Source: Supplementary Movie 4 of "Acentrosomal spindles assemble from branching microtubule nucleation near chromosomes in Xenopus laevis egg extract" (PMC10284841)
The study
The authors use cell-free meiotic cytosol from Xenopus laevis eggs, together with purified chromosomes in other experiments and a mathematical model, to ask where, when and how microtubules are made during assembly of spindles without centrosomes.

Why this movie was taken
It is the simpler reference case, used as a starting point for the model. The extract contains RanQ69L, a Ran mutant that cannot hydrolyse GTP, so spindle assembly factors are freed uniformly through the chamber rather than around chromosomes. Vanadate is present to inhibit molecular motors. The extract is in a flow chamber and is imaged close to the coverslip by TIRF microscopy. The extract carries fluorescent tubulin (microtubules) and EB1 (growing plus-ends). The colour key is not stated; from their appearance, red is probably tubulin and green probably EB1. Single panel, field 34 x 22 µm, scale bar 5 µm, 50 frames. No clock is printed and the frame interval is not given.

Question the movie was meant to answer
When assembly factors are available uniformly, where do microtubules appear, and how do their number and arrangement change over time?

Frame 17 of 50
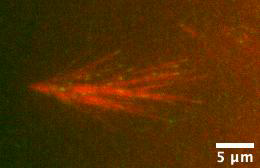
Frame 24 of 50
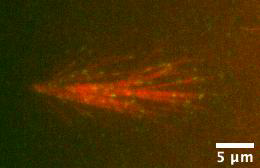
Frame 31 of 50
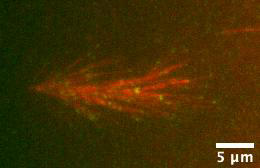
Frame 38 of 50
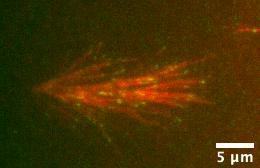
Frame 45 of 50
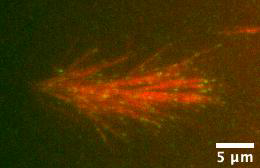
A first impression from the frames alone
The densest part of the network moves forward while the apex stays put. Seen: in frames 19-24 the brightest tubulin lies roughly 5-12 µm ahead of the apex. By frames 33-41 it lies mainly about 12-20 µm ahead, and the old rear core is dimmer and more open. The apex does not move. Inference: the zone of productive branching may travel along the fan as older lattice is lost and newer lattice matures, or daughters made at the rear may leave their polymer farther forward as they grow. Motor-driven sliding is less likely with vanadate and a fixed apex. The earlier notes describe gains and losses in each region but not this relocation.

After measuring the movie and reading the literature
The microtubule fan fills in toward its front
In one branching microtubule fan, tubulin builds up faster in the front half than in the rear half while the growing tips keep the same average position, and whether the brightest spot itself moves forward depends on how an uneven background is corrected.

What is missing comes first. A blank image to correct uneven illumination, a bleach mark and labelled nucleation factors are not available, and no other movie repeats this condition. All counts below concern one fan.

Branching factors are freed everywhere in this extract, so one mother filament grows into a fan whose branches point forward. The first reader saw its densest zone move from the rear-middle to the front half.

A forward redistribution of tubulin is real in this fan. Front tubulin rises from 0.65 to 0.92 of rear tubulin between frames 17-24 and 33-41; 9 of 9 later frames exceed the early median, with or without flat-fielding. All six combinations of correction and measure agree in direction.

Whether the brightest point moves is unsettled. Without correction, the summed peak jumps from 7 to about 14 µm; after dividing by the left-to-right background it stays near 7 µm. Movie 2's vignetted field and the same laboratory's practice favour illumination, but faint single filaments do not show the gradient clearly.

The rear is not spent. The whole fan dims to about frame 30, then the rear recovers and exceeds its earlier level, though it is wider and slightly less dense. Growing tips do not relocate during the claimed interval. Because only a third to a half of inserted comets were recovered, I repeated the test without detection: EB1 rises in both halves, its centroid is 11.5 and then 11.0 µm, and its front/rear ratio has no trend. EB1 did move forward before frame 17 and after frame 42.

Nothing visible is carried forward: texture displacement is zero over one to four frames, and an imposed shift is recovered. This fits vanadate and the nearly still speckles in similar feathers (PMC10881172).

Some measurements speak against my reading. A translating profile fits better than a fixed one, so infilling and a wave are not separated by shape. Rear sharpness dips while front sharpness rises, and background falls about 40%, so bleaching or focus may add to the contrast.

I favour continued branching in a stationary fan whose front fills later; this cause is inferred. The source paper supplies the frame: its Supplement predicts that the maximum of the plus-end distribution advances when B > 1, and Fig. 3c shows plus-end curves shifting early and then staying. It does not plot tubulin by choice. PMC6519983 measured tubulin profiles at two times, in a figure I could not view. What remains is a small difference between tubulin and EB1 in one fan. I score it low.

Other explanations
1. Travelling zone of productive branching that leaves a spent rear (first reader). For: translating-shape fit, raw peak. Against: rear EB1 rises and rear tubulin recovers; EB1 does not advance in f17-41. EB1 does advance before and after that window, so a brief wave elsewhere in time is not excluded. 12%.
2. Transport or sliding. Against: zero texture shift with working control, vanadate; similar feathers have nearly still speckles (PMC10881172). Stable bundles could hide sliding of single filaments. 3%.
3. Illumination or display alone. For: flat-fielded peak stays near 7 µm. Against: a fixed gradient cannot change a ratio over time (9 of 9 frames). 5% as sole cause.
4. Bleaching, tubulin loss or focus. For: background falls about 40% by f25; the whole fan dims to f30; rear sharpness falls from 2.89 to 2.37 (f18 to f28) and recovers to 2.84 at f34, while the front rises from 3.20 to 3.55 to 4.31. An older, more bleached rear, or slight rear defocus or lift, would raise front/rear tubulin while EB1 stays flat. Against: the rear recovers, yet the ratio keeps rising. 5% as sole cause, 35% as contributor.
5. Second fixed hub at 12-15 µm. For: a local maximum arises there in place. Against: the second fitted component peaks at 19.9 µm. 10% as contributor.

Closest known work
Nearest: PMC10284841 (source, opened): same condition; plus-end maximum predicted to move forward and measured to shift, then stay. Left over: tubulin front/rear keeps rising in one fan while EB1 front/rear is flat.
PMC6519983 (opened by passages): RanQ69L + vanadate networks, branching favours older lattice near minus ends; axial tubulin at 10 and 14 min for 59 networks with blank-image correction, and snapshots used because time-lapse bleaches existing filaments. I could not view that figure, so it may already show the tubulin shift.
PMC10881172 (opened by passages): vanadate feathers with low density at the vertex, growing, with nearly immobile speckles; no moving peak seen in the passages.
PMC5207775 and PMC5814149: abstracts only; travelling waves and autocatalytic nucleation.

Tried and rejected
Flat-fielding from frames 1-4 gives different peak positions by assumption, so no peak position is claimed. Single-filament brightness as illumination ruler: too faint and threshold-biased. Comet counts alone: recovery of about a third in crowded frames, so repeated without detection. NMF as evidence for a hub: rejected. Movie 2 fan: contaminated. Frame interval is not stated, so no speed or U/2 test. My first version said the apex changed by under 0.3 µm and that sharpness was kept in both halves; both were too favourable and are corrected here.

